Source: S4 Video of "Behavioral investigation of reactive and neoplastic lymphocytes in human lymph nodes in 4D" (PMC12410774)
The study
The authors film living slices of human lymphoid tissue, both reactive and from lymphomas, and track B cells and PD1-positive T cells to describe how they move and behave.

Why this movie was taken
It is an example of a stained reactive tissue, hyperplastic tissue from the pharyngeal tonsil. A 350 µm slice was stained live with antibodies and imaged on a confocal microscope at 37°C under perfused, oxygenated medium. Red: PD1-positive T cells. Blue (looks cyan in the frames): CD20-positive B cells. Green: CD35, which marks the follicular dendritic cell (FDC) network. Single panel, shown in a gridded box. Scale bar 20 µm. A clock (h:min:s) is at lower right; it reads 0:00:20.771 in the first usable frame and 0:00:00.000 in the last, so playback may loop back to the start. The frame interval and total duration are not stated.

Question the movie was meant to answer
How do individual B cells and PD1-positive T cells behave over time in reactive human tissue, in position, shape and contact with neighbours?

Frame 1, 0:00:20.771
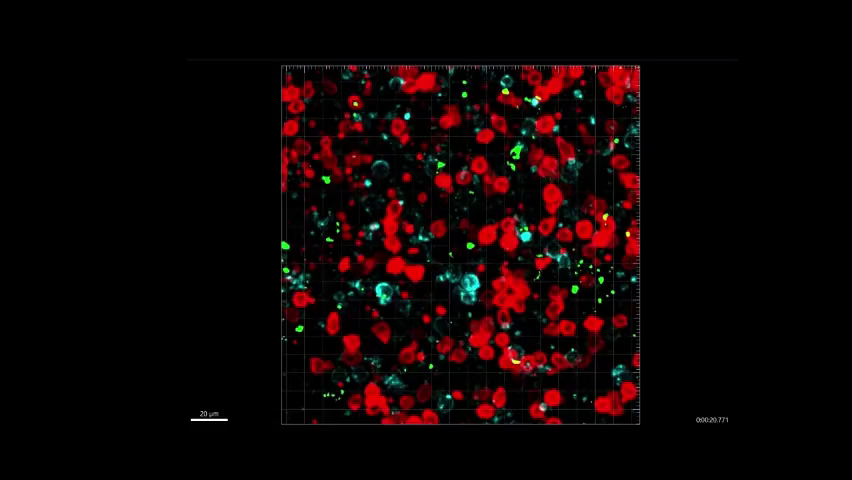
This is living pharyngeal tonsil, a mucosal lymphoid organ where B cells respond to antigen with T-cell help. In germinal centres, follicular dendritic cells (FDCs) hold antigen on a mesh of processes using complement receptors such as CD35. B cells take up that antigen and present it to PD1-high follicular helper T cells, whose brief contacts help decide which B cells survive and divide. PD1 also appears on other activated T cells, so the label alone does not prove helper identity. The experiment asks how these cells move, deform and touch within largely preserved tissue.

PD1-positive T cells dominate here, many outlined by surface label, roughly 8–10 µm across, some rounded and others elongated or tapered, as motile lymphocytes can be. Several are packed together, including a rosette about 20 µm wide around a small dark centre, perhaps an unlabelled cell. CD20-positive B cells are sparser and show patchy membrane rings; a few pair up or lie against T cells. CD35 appears as scattered fragments, not a continuous mesh, suggesting a follicle edge, disrupted network or incomplete antibody penetration. Where CD35 overlaps PD1, the cells may touch or merely overlap in depth. One frame cannot show which contacts last.

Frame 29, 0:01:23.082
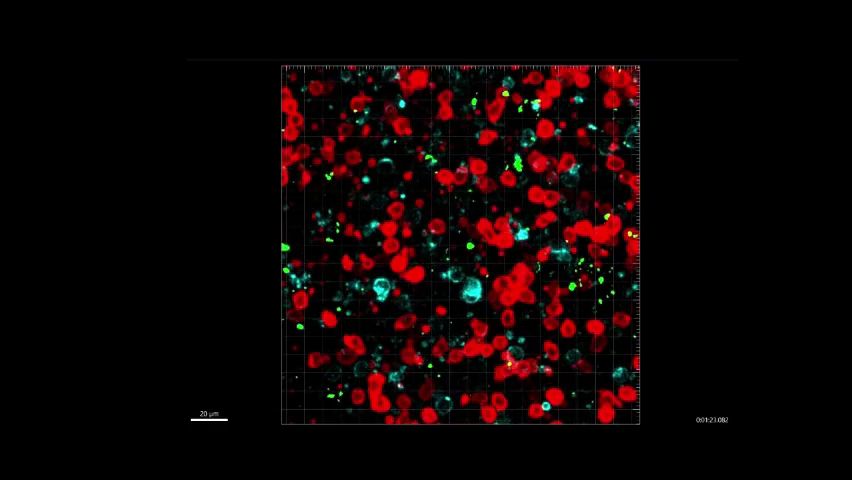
The PD1-positive T cells are actively crawling, while the CD35-positive FDC fragments mostly hold their positions. That contrast argues against whole-slice drift as the cause. Within about a minute, many T cells shift by several micrometres, and one below the more distant bright B cell rounds by 0:41, stretches out at 1:02 and shortens by 1:23. Actin-driven protrusion and rear contraction probably power these changes, though cells entering or leaving the imaged depth can mimic them.

The T-cell cluster stays in place while its members rearrange: its dark centre fills by 0:41, then several smaller gaps appear. This weakens my suggestion of an unlabelled cell at its core; the gaps may be the dim interiors of surface-labelled T cells.

The brightest CD20-positive B cells barely travel. The central pair now forms one rounder profile, probably through overlap or movement in depth rather than fusion. Neighbouring T cells persist beside some B cells, but proximity does not show signalling.

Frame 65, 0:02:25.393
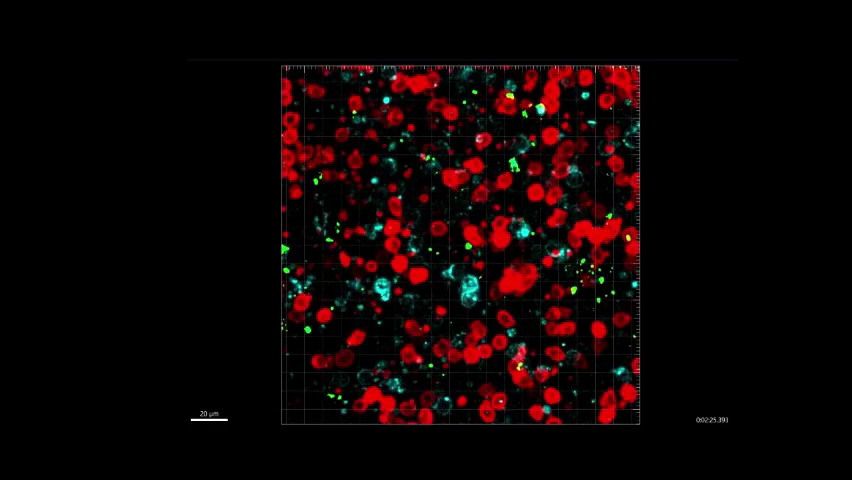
The T-cell neighbourhoods are turning over while some B-cell contacts persist. The group of PD1-positive T cells beside a bright CD20-positive B cell spreads by 1:44, then splits by 2:05. Some members end several micrometres away while others stay against that B cell. Independent crawling within a loose aggregate could explain this, though cells may also have changed depth. The larger cluster stays together as its outline changes from lobed to compact.

The central B-cell pair separates again into two stacked rings, joined but distinct by 2:05, which supports my earlier reading of overlap rather than fusion.

One T cell carries a CD20-positive patch from 1:44 onward. It could be an adhering B-cell fragment, transferred membrane or overlap in depth.

I should qualify the claim that CD35 is static: near one edge, two fragments move about 4–7 µm in opposite directions, probably carried by cells or loose, rather than anchored in FDC mesh.

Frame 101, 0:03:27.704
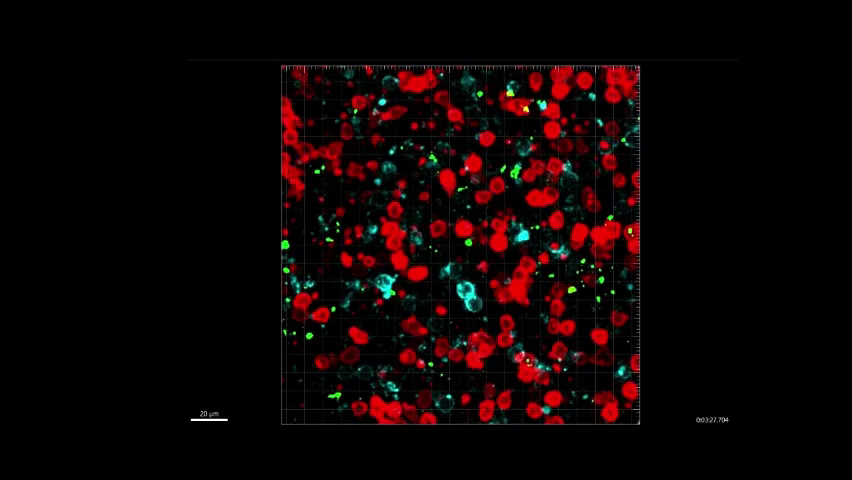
The PD1-positive T cells keep exchanging neighbours at different rates. In the broad aggregate near one edge, a T cell separates from the group between 3:07 and 3:27. The large central cluster instead changes from compact to diagonal, then to a more upright column, without dispersing. Its members probably crawl over one another, with adhesion or crowding holding them together; shifts in depth could add to the effect.

The central CD20-positive B-cell pair pivots and resolves into two rings by 3:27, still touching along a narrow junction. Recently divided sisters or two adhering cells would both fit.

The bright B cell beside two stacked T cells stays next to them throughout, while neighbours elsewhere move on. In human lymphadenitis, PD1-positive T cells make both short and long contacts with B cells (PMC8534096), so this is compatible with help but does not demonstrate it.

On the more distant bright B cell, a CD35 spot seen at 0:20 and again at 2:05 is back by 3:07, at the neck between its ring and a small lower lobe. Because human B cells also express CD35 (PMC6614493), I should not have treated every fragment as FDC.

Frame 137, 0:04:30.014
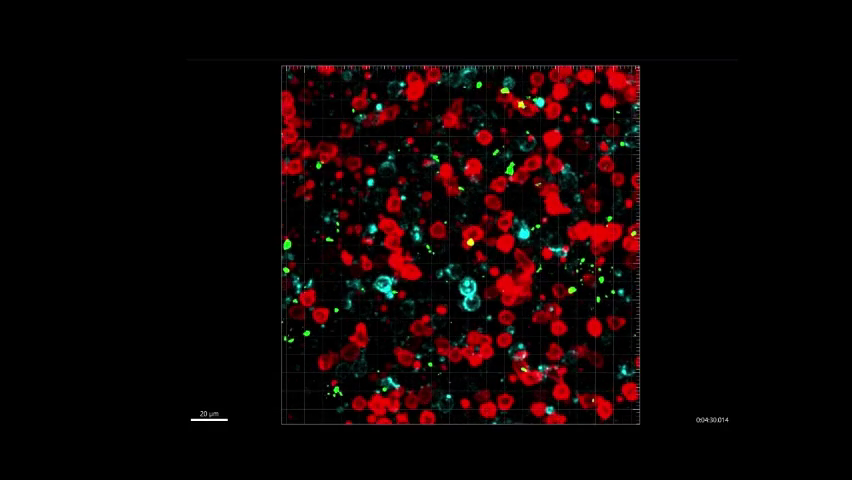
A PD1-positive T cell near the centre meets a nearly stationary CD35-positive fragment. The cell is round at 3:27, stretches by 3:48, and overlaps the fragment by 4:30. It probably crawled over or against it while scanning its surroundings, though passage at a different depth would look similar. The fragment's stability suggests it is held by FDC processes or an immobile cell.

Nearby, two T cells reorganise into a chain and then a wedge with neighbours. The large cluster extends an arm by 4:09 and is looser by 4:30, so whatever holds it together permits rapid rearrangement.

The CD20-positive B cell beside two stacked T cells keeps its position, and the lower T cell shifts about 3 µm toward it, prolonging their proximity. The central B-cell pair remains joined at a narrow junction; a bright CD20 spot within the upper ring could be folded membrane or internalised antibody. The CD35 signal on the more distant bright B cell narrows to about half its area by 4:30 but stays at the same neck, so the material is probably tilting through the imaged depth rather than leaving.

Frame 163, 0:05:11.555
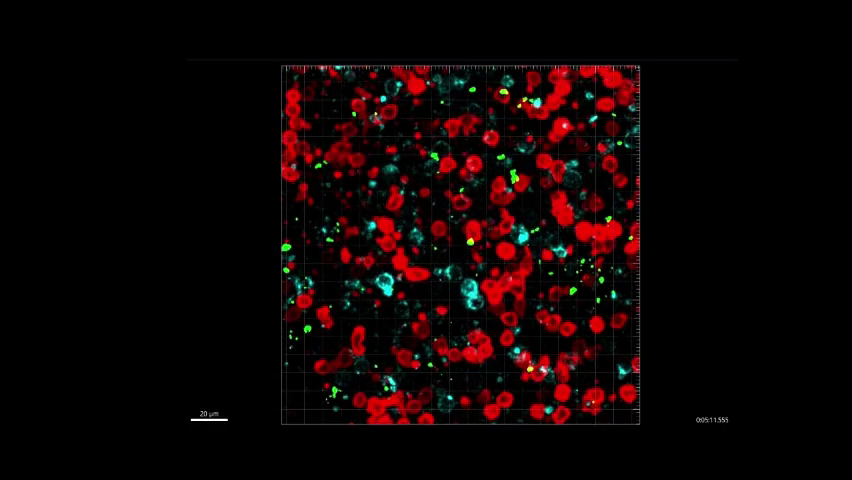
Several PD1-positive T cells are contacting or releasing neighbours within tens of seconds, consistent with continued crawling. The T cell at the stationary central CD35 fragment stretches across it by 4:50, then by 5:11 draws into an upright body with the fragment at its lower end. The persistent overlap favours adhesion over a chance pass, though depth overlap remains possible. Another T cell reaches a second CD35 fragment, which shifts about 4 µm as it arrives, so this fragment may be loosely held and pushed or pulled.

The large T-cell cluster opens into a network with gaps, and its near margin advances about 7 µm toward the central CD20-positive B-cell pair, almost touching it. Beside the other B cell, the lower T cell moves about 4 µm away while the upper one stays, so one of those two associations is loosening.

One T cell gains a CD20-positive spot by 4:50, and the two move together by 5:11. Adhering B-cell debris or transferred membrane now seems likelier for this cell than chance overlap.

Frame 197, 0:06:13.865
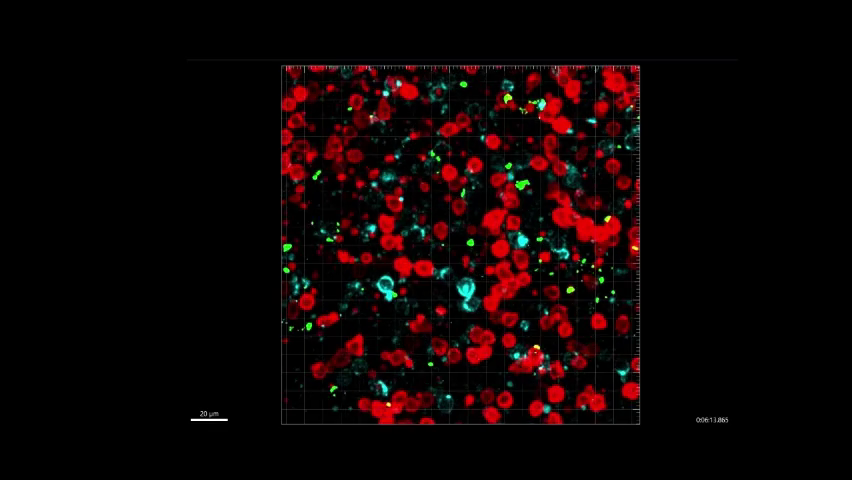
The PD1-positive T cells are letting go of several contacts, which suggests brief scanning rather than stable attachment. The T cell at the central CD35 fragment has left it by 5:32 and, if I have followed the same cell, crawls about 12 µm away by 5:53, then slows beside another T cell. The fragment stays put. I earlier favoured adhesion, but any bond was short-lived and did not stop the T cell from leaving.

The second CD35 fragment pivots and shifts about 6 µm as its T cell separates from it, supporting my view that it is loosely held.

The large T-cell cluster resolves from a network into a loose column of rounder, distinct cells. Its margin comes close to the central CD20-positive B-cell pair around 5:53, then draws back, so no lasting contact forms.

The bright B-cell sites move by only about 2–3 µm. On the more distant one, the CD35 spot that had faded at 5:11 is back at the same neck by 5:32 and persists; it could be captured FDC material or clustered B-cell CD35.

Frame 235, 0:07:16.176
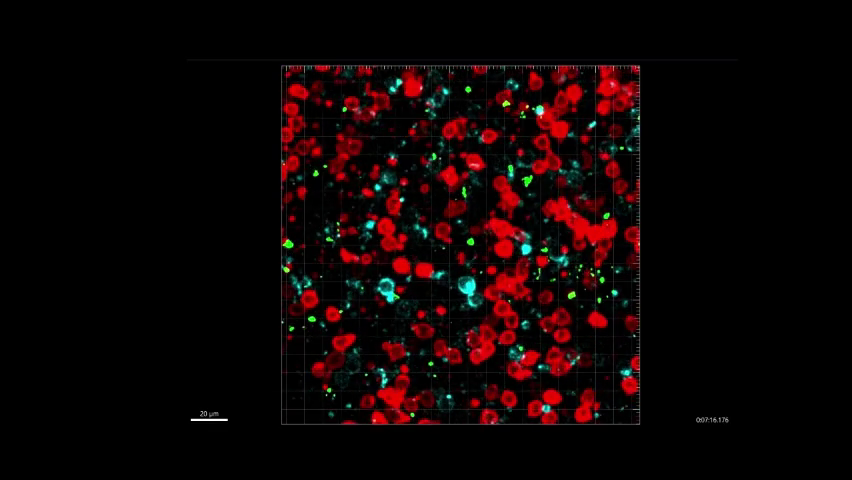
A CD35-positive fragment appears to pass from a PD1-positive T cell to a CD20-positive B-cell profile below the large cluster. It starts over the T cell, loses that overlap by 6:34, then travels about 7–8 µm to the nearly stationary B-cell profile by 7:16 while neighbouring T cells rearrange. Crawling T cells may have pushed it there, or the B cell may have bound it; uptake is not shown. The CD35 spot on the more distant bright B cell persists too, so at least that association outlasts most T-cell contacts seen here.

The bright B cell beside the two stacked T cells is moving as well: it slides about 4–5 µm along the lower T cell, which stays in place, so B-cell motility or local pushing now changes this contact.

The central B-cell pair pivots: its lower member swings aside and forms a distinct ring by 6:55, yet the narrow junction holds. CD20 signal now fills more of the upper ring, probably because its membrane tilted through the imaged depth.

The large T-cell cluster packs together again by 6:55, then a rounded cell stands apart at its lower end by 7:16. Its spacing is therefore reversible, not a steady dispersal.

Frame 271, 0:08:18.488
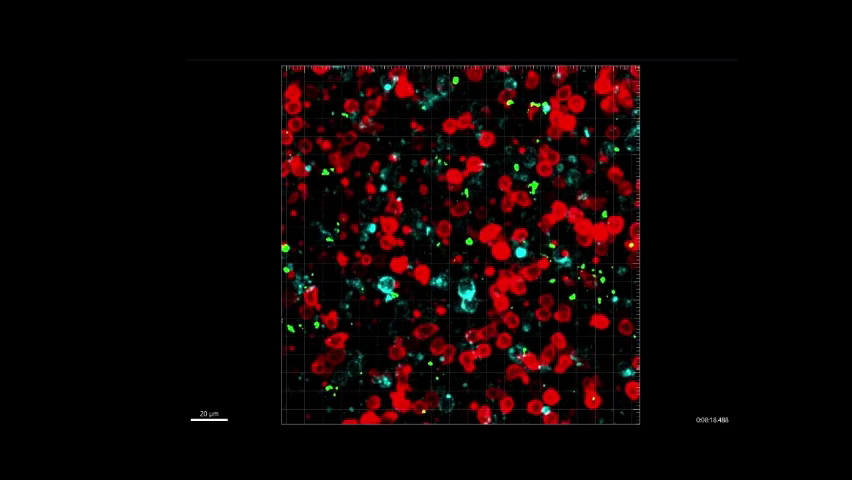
A PD1-positive T cell briefly overlies the CD20-positive B-cell profile below the large cluster, then moves off, and the CD35 spot stays with the B cell. The T-cell ring covers both labels at 7:36, but by 7:57 the B-cell profile is exposed again with its spot in nearly the same place. This favours binding to the B cell, or clustering of its own CD35, over a fragment pushed there by T cells. The T cell was probably scanning the B-cell surface, though passage at another depth would look similar.

Above the large cluster, PD1-positive profiles stretch into an arch at 7:36, then shorten into a rounded oval by 8:18, as crawling T cells do when they retract; two aligned cells could also form the arch. The cluster itself sends a diagonal arm away from the B-cell pair.

In that pair, the lower cell swings back beneath the upper. CD20 now looks brightest at their junction, probably from closely apposed or overlapping membranes.

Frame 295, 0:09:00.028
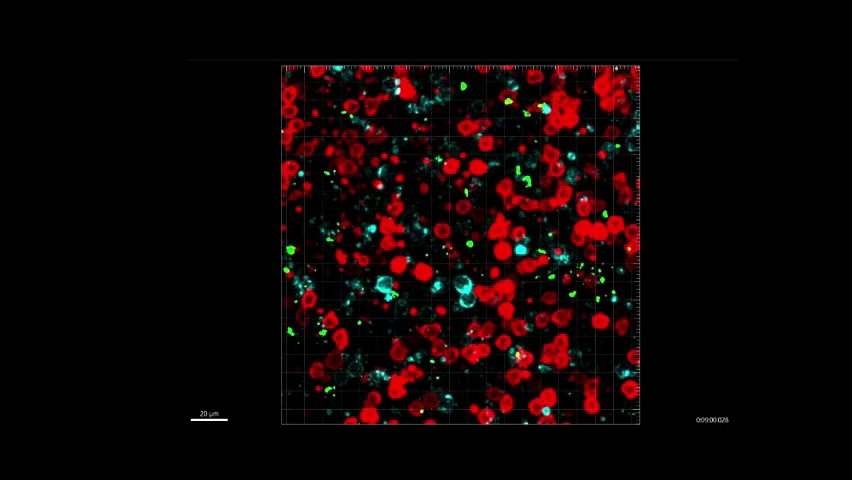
The large cluster of PD1-positive T cells is regrouping and again reaches the central CD20-positive B-cell pair. Its diagonal arm pulls away as a separate tapered group by 8:39, while the cells left behind pack together. By 9:00 a T cell on the near side has closed the remaining gap and appears to touch the pair near its junction. Repeated approaches suggest local scanning, but whether this contact lasts is unknown. The B-cell rings separate more clearly yet remain joined.

Above the cluster, T cells leave the neighbouring chain and join others in a curved file about 40 µm long by 9:00, probably through independent crawling along shared spaces. Just above the file, the larger of two CD35-positive fragments changes shape and shifts toward the smaller, narrowing their spacing from about 14 to 8 µm; it therefore seems loosely held, and passing T cells may have pushed it.

Farther up, a CD20-positive streak at a T cell's edge separates from it by 9:00, favouring loosely attached B-cell debris over stably transferred membrane in this case.

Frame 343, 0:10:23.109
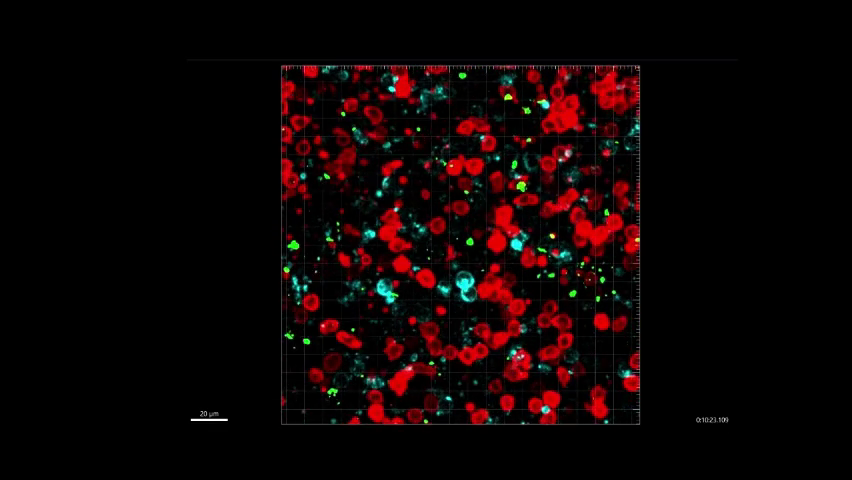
The PD1-positive T cells are changing company again, while one T cell and its B-cell neighbour seem to travel together. Beside the central CD35 fragment, which stays put, the bright CD20-positive B cell and the lower of its two stacked T cells drift about 4–5 µm the same way, still adjacent. Joint movement favours adhesion, though local crowding could carry both.

At the central B-cell pair, the T-cell margin tapers onto the lower B cell at 9:41, then rounds up and leaves a narrow gap by 10:23, so this contact, if real, was brief. The curved T-cell file breaks apart. Above it, a dim T cell bearing a CD20-positive patch overlaps the larger CD35 fragment by 10:02, and the two fragments spread from about 8 to 12 µm, so this cell may be pulling loosely anchored material. Below, other T cells link into a U-shaped chain.

I overstated CD35 binding at the B cell below the cluster: its spot shrinks to specks by 9:20 and is gone by 10:02, through detachment or a change in depth. A T cell overlies that B cell again by 10:23, consistent with repeated scanning.

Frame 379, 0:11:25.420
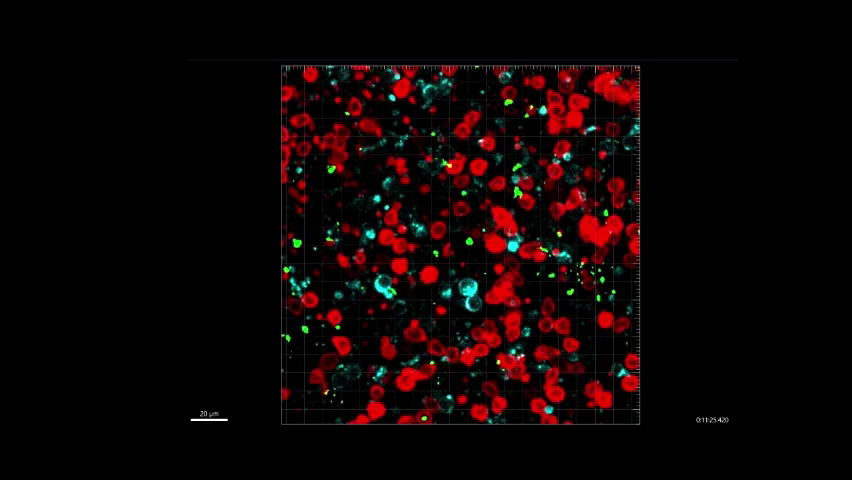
The large cluster of PD1-positive T cells renews contact with the central CD20-positive B-cell pair, then lets go. By 10:43 its near margin presses against the upper B cell, where the two labels overlap. By 11:04 only a narrow protrusion reaches it, and by 11:25 a gap of about 5 µm has opened. T cells probably probed the B-cell surface and retracted, although depth overlap could mimic touch.

The B-cell pair shifts about 4 µm toward the chain below while staying joined, even as the CD35 fragment above stays put, so local pushing or B-cell movement fits better than tissue drift.

The U-shaped T-cell chain breaks into a short column and smaller groups, showing how temporary these alignments are. By contrast, the bright B cell and its lower stacked T cell remain adjacent after another small shift, which modestly strengthens the case for adhesion. On that B cell's other side, a T-cell profile lengthens toward a CD35 fragment, through protrusion or overlap with a neighbouring cell.

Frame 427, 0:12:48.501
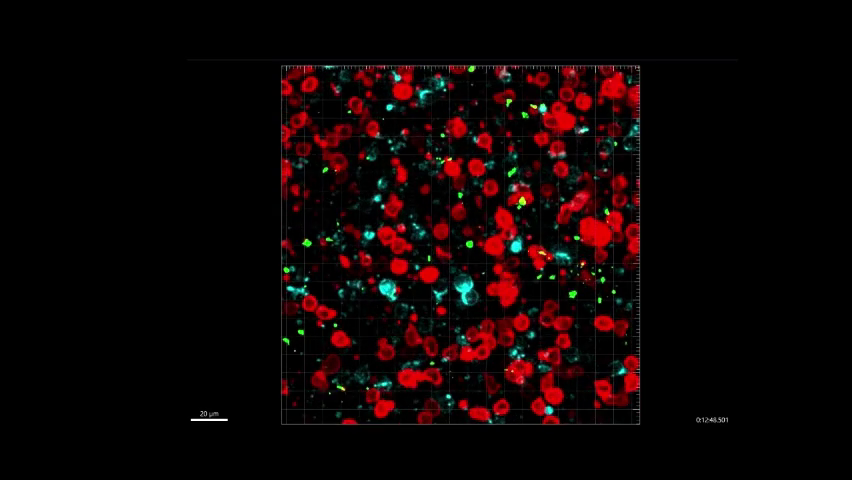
One PD1-positive T cell appears to have engaged the larger of the two CD35 fragments above the central cluster and moved it. The cell slides across it by 11:46, and by 12:48 the fragment lies over its body, about 6 µm from where it began and about 17 µm from its smaller partner. The central CD35 fragment barely moves, so a T-cell push or pull fits better than tissue drift, although overlap in depth remains possible.

The T cell and bright CD20-positive B cell that drifted together now show a gap of about 3 µm, which weakens the case for stable adhesion. The upper stacked T cell still reaches that B cell, so its contacts may simply be changing.

The central B-cell pair returns about 3–4 µm without separating, as the large T-cell cluster repacks away from it. At the more distant B cell, the long-lived CD35 spot is still clear at 12:07 but has faded to a trace at the cell's neck by 12:48. It may have rotated behind the cell or moved in depth, so loss of the association is not shown.

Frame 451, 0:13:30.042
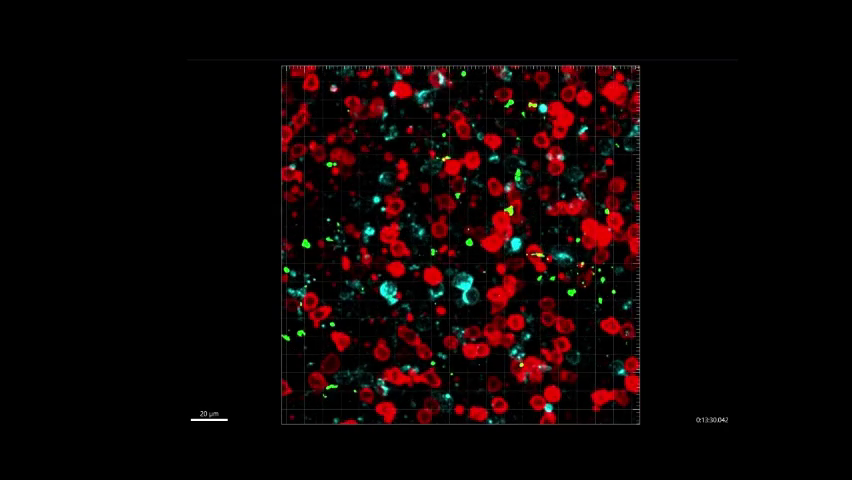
The PD1-positive T cell engaged with the larger upper CD35 fragment probably continues to push or pull it. The cell narrows from a rounded to an upright profile by 13:09, and the fragment shifts about 9 µm in total, from over its body to its edge. By 13:30 the fragment meets the upper of the two stacked T cells, so it could change carriers. A CD20 patch remains near the first cell's other end, consistent with attached B-cell material, though depth overlap is possible.

The smaller fragment now borders a faint CD20-positive ring that came into view nearby. This suggests contact with a B cell, or CD35 clustered on its surface, so I should not assume that fragment is loose FDC debris.

The central CD35 fragment and joined B-cell pair barely move. Beside them the large T-cell cluster loosens into a thinner diagonal group, its near margin edging closer without clear contact. The stacked T cells narrow their gap to the bright B cell, supporting intermittent contact.

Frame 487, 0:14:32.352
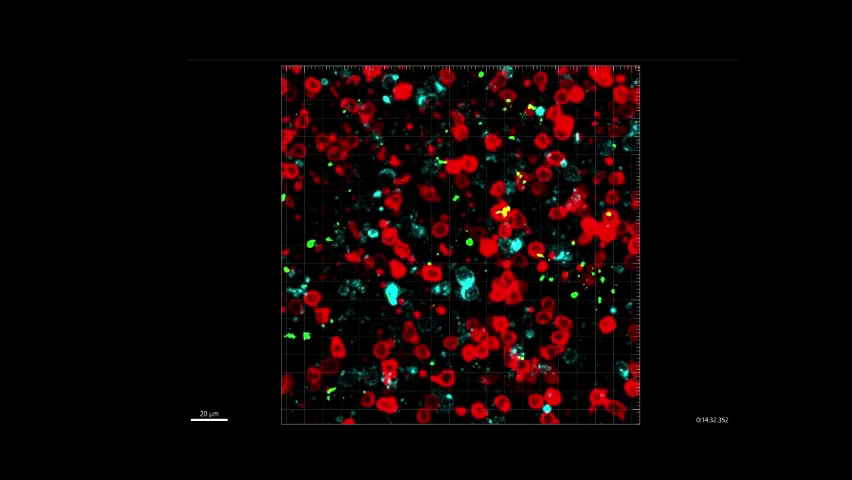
The larger upper CD35 fragment seems to change carriers, as I suggested it might. The upper of the two stacked PD1-positive T cells separates from its partner and moves beneath the fragment by 13:50. By 14:32 the fragment, now more branched, overlaps this cell while moving only about 3 µm. T-cell crawling over loosely anchored material would explain this, though depth overlap remains possible. The lower T cell now borders a faint CD20-positive profile, either a second B cell or more of the bright B cell's membrane.

The large T-cell cluster reaches toward the central B-cell pair and appears to touch its lower member at 13:50, then packs together about 7 µm away by 14:32: another brief probe. The pair stays joined.

The more distant bright B cell narrows into an upright, elongated profile, probably through deformation or rotation in depth. The smaller CD35 fragment breaks into a beaded line beside a T cell as the faint B-cell ring fades, weakening my suggestion of B-cell attachment.

